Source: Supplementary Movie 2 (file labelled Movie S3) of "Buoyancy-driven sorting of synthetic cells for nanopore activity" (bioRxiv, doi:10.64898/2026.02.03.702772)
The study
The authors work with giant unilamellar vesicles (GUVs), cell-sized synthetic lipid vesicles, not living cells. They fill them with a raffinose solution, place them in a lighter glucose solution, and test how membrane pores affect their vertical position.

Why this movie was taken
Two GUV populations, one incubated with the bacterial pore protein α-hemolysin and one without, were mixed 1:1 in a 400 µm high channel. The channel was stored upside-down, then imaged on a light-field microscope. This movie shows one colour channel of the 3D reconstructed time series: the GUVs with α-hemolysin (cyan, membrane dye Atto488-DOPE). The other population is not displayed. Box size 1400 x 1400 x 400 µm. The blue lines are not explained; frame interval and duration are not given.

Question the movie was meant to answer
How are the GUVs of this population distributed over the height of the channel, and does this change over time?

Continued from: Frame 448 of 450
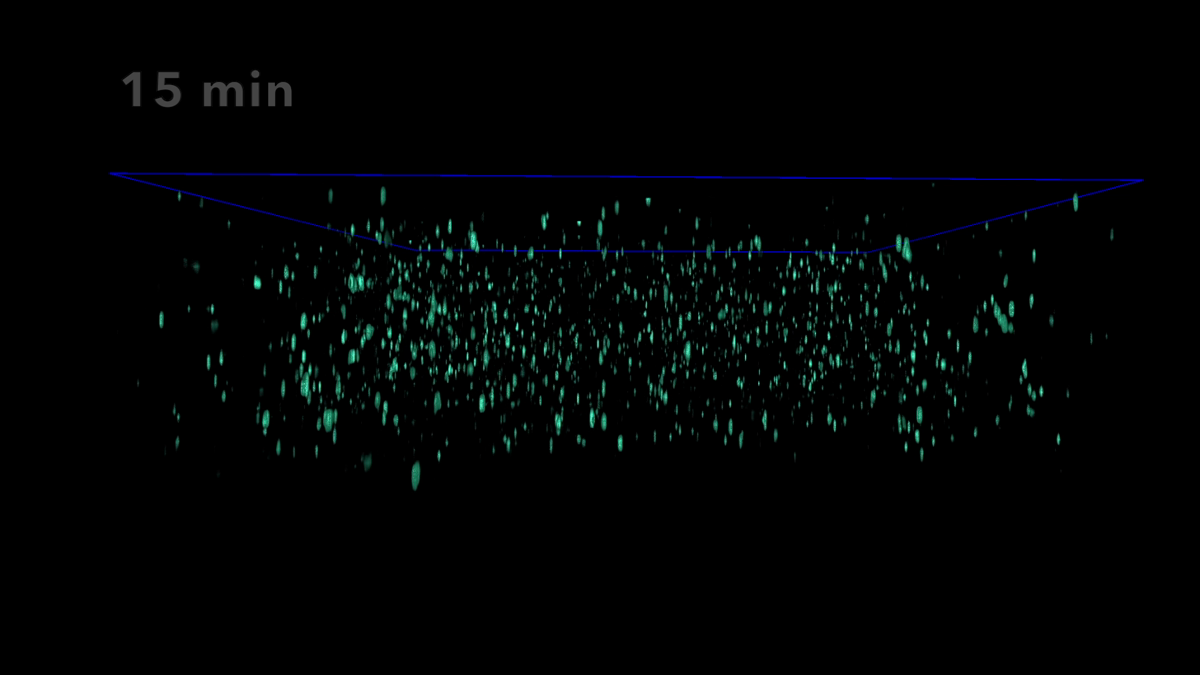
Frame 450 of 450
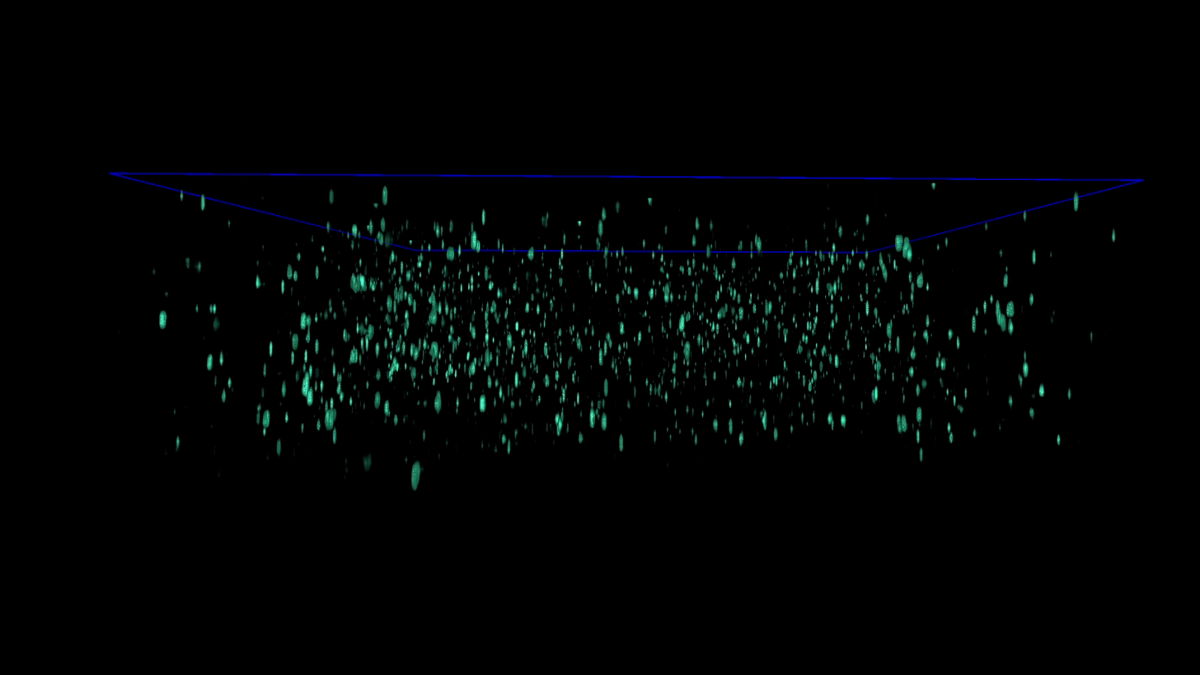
The α-hemolysin vesicles stay suspended across the channel height, and no front or floor layer forms in these last frames. Between the final two frames, vesicles shift only slightly and mostly sideways, as expected for membranes whose raffinose–glucose exchange has left little density difference for gravity to act on. The large pair and the vesicle below the ceiling keep their levels. A few membranes near one edge brighten without moving much, more likely a reconstruction effect than new dye or pore insertion. The elongated cluster near the opposite edge now shows its lowest vesicle clear of the others, which makes firm attachment unlikely for that one.

Over about 15 minutes, then, this population keeps a broad, nearly stable height distribution. Vesicles with only the treated dye mostly hold level or drift gently upward. Most of the sinking minority also carries the pore-free population's dye, so it probably consists largely of pore-free or mixed membranes and says little about treated vesicles lacking pores.

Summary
The GUVs carry raffinose into a lighter glucose solution, so an intact vesicle should sink. From other work, α-hemolysin pores should let raffinose leave and glucose enter until the densities nearly match and gravity has little to pull on. At the start, membranes marked by Atto488-DOPE are already spread over much of the channel height, so most exchange probably took place before imaging. They remain suspended at 5, 9 and 12 min and at the end, about 15 min, with no descending front or growing floor layer. Most vesicles carrying only this dye hold level or rise by a few micrometres per minute, fastest in the first minutes. Exchange can bring vesicles only to neutrality, so weak flow probably lifts them. A minority sinks throughout, mostly on one side. About two thirds of these sinkers also carry the pore-free population's dye, against about a fifth of level vesicles, so they are probably largely pore-free or mixed membranes. One large vesicle without that dye sinks early, brakes near 3 min and then stays above the floor, as if its exchange had finished. Pore insertion and sugar exchange are inferred, not seen.

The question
The α-hemolysin vesicles are distributed broadly over the channel height, and this barely changes over about 15 min. Frames 1, 124, 253, 356 and 450 show the same suspended cloud, without a dense ceiling or floor layer. The movie answers clearly that the population does not settle as a whole. It gives the distribution itself only partly: the oblique view mixes height with depth, and vesicles enter and leave the imaged volume, so a modest shift could be missed. By itself it cannot show that the pores cause suspension. The companion channel supports this: there large pore-free vesicles lie low from the start and more gather at the floor, though many smaller ones also stay suspended, piled up on one side by the circulation. The composite movie shows the same vesicles in the treated colour, so the identification as the pore-active channel is sound.

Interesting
First, sinking follows membrane identity (frames 102–448). Only about 4% of treated-only vesicles sink clearly, against more than a quarter of those with both dyes, even on the side where most sinking occurs. I am fairly confident of the association, less of its cause: signal crossover between channels, lipid exchange or attached pairs could each produce it. Imaging each population alone, then mixing them with a pore-permeant dye, would decide.

Second, treated-only vesicles sometimes slow down. The large one falls at roughly 1 µm per second, then abruptly slows (frames 16–102), and a bright one loses about half its speed (frames 270–450). This could be sugar exchange finishing during imaging. Confidence is moderate for the first and low for the second, because local flow could also weaken. Following dye influx and height in the same vesicle would test it.

Third, most treated-only vesicles rise gently while sinkers gather on one side, and upper vesicles drift toward that side as lower ones drift away. Settling vesicles dragging fluid, or a thermal gradient, could drive such circulation and disturb density-based sorting. I am fairly confident that flow exists and unsure of its source. Neutral tracer beads with and without heavy vesicles would separate the two.

